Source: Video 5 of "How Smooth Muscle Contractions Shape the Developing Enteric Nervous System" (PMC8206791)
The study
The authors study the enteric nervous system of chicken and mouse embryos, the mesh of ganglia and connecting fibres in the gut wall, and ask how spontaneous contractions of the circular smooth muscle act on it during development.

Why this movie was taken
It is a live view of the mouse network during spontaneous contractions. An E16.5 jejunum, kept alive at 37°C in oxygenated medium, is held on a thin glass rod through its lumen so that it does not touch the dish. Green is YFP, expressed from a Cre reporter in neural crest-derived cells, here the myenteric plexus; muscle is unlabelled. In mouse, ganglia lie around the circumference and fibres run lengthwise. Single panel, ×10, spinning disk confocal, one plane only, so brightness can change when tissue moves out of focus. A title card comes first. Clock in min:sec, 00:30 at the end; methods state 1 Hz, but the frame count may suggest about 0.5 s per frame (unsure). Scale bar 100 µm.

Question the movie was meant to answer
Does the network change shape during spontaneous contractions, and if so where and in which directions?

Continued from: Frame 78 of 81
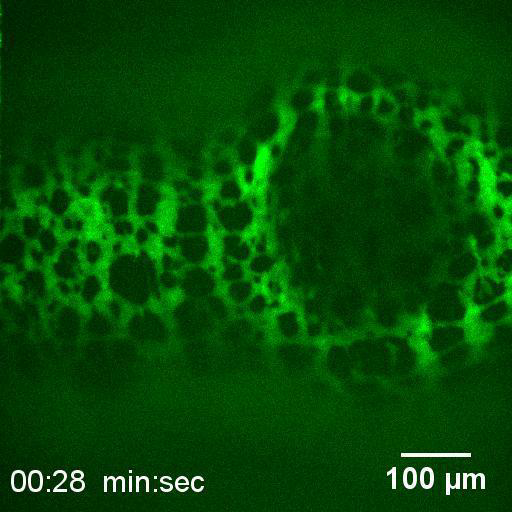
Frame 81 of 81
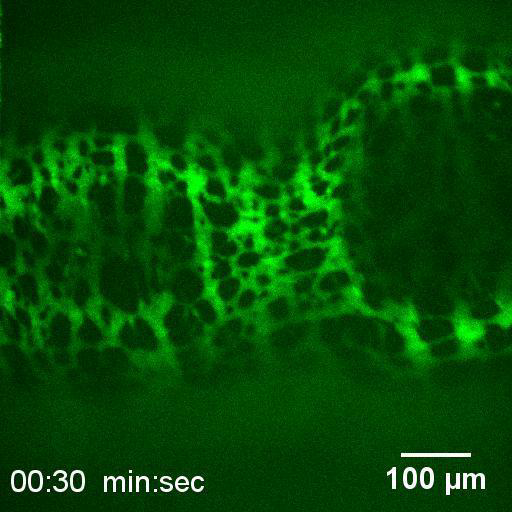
The fifth circular muscle contraction has probably moved into the ballooned segment, with relaxation following behind, and the recording ends mid-cycle. The in-focus front advances about 105 µm, fastest in the middle half second, while a strand behind it slips only 10–15 µm the other way. At the new constriction the in-focus width falls from about 350 to 220 µm, while farther ahead the upper flank bulges some 65 µm outward.

The mesh just behind the front deforms as it comes into the plane: it shortens by about 15% around the circumference, mostly in the first half second, and lengthens by only about 5–10% along the gut. A newly emerged oval stays near 60 by 30 µm, so tension is probably held. Behind, the flanks sharpen and the centre dims.

Five waves have now run the same way, roughly 5–7 s apart, so ganglia and gaps are repeatedly squeezed around the circumference and recover. Lengthwise changes are smaller and less consistent, and sustained fibre stretch is not shown; one tilted optical plane limits that reading.

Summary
YFP-labelled neural crest cells form a mesh around the jejunum: thick ganglionated strands run mostly around the circumference, with thinner bridges and crest-free gaps between them. Unlabelled circular muscle probably deforms this mesh with travelling contractions. After about two quiet seconds, a first wave took hold between 00:03 and 00:05 and travelled along the gut. Four more followed the same way, starting near 00:08, 00:15, 00:21 and 00:26. The in-focus front averaged about 70–150 µm per second, slowest in the second wave. Ganglia slid only tens of micrometres, often toward an arriving contraction and then back, so the contraction passed through the wall rather than cells migrating. At each constriction the flanks drew inward and the mesh was flattened around the circumference. Relaxation followed behind, with gaps rounding again. Segments between constrictions ballooned, most strongly near 00:22, perhaps because displaced luminal fluid stretched relaxed wall. The recording ended at 00:30, with the fifth wave still advancing. Dark centres are wall outside the optical plane, not loss of YFP.

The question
Yes, the network changes shape, mainly around the circumference, and the strain travels with each contraction and reverses. Circumferential squeeze is well supported. The largest gap shortened by about 20–25%, from roughly 80–85 to 64–68 µm, in every wave and largely recovered. Whole patches of mesh followed out of a constriction, strands and gaps together, lengthened around the circumference by about 30–60% as it released (frames 36–39, 46–52, 61–65, 73–77). Lengthwise change was much smaller. Patches were often 5–10% longer while squeezed, but this was not in step with the squeeze everywhere, and the slope of the wall could produce it. Neighbouring ganglia and strands kept nearly constant spacing, and much lengthwise motion was shared sliding. A small lengthwise stretch is possible; a large one is not seen here. Compression within single ganglia was not resolved. One plane, tilt and unlabelled muscle limit the measurements.

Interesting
First, all five waves entered from the same end, 5–7 s apart, about ten per minute. Calcium waves in younger mouse midgut cultured for two days run at similar rates, about eight per minute and 100 µm/s, and start at random points before spreading both ways (PMC11458798). In the paper's lower-magnification movie of E16.5 jejunum, constrictions also approach each other from both directions, so one fixed direction is not a rule. A temporary dominant site outside the field, or mounting, could explain the pattern here. I am confident of the pattern, not its cause. Imaging calcium along the whole gut and cutting the segment would test origin. Motility before E18.5 is reported to be purely myogenic (PMC11363105), so tetrodotoxin should leave the waves unchanged.

Second, wall ahead of a constriction ballooned, one flank often far more than the other. Fluid pressure and bending could contribute; moderate confidence in real distension, low in mechanism. Neural relaxation is unlikely at this age. Opening or draining the lumen would test pressure.

Third, the mesh shortened around the circumference far more than it lengthened along the gut, so its in-plane area fell. The wall may thicken radially when squeezed, giving ganglia mainly circumferential compression; moderate confidence, since slope can mimic part of this. Fast volumetric imaging with labelled muscle would measure strain in all three directions.

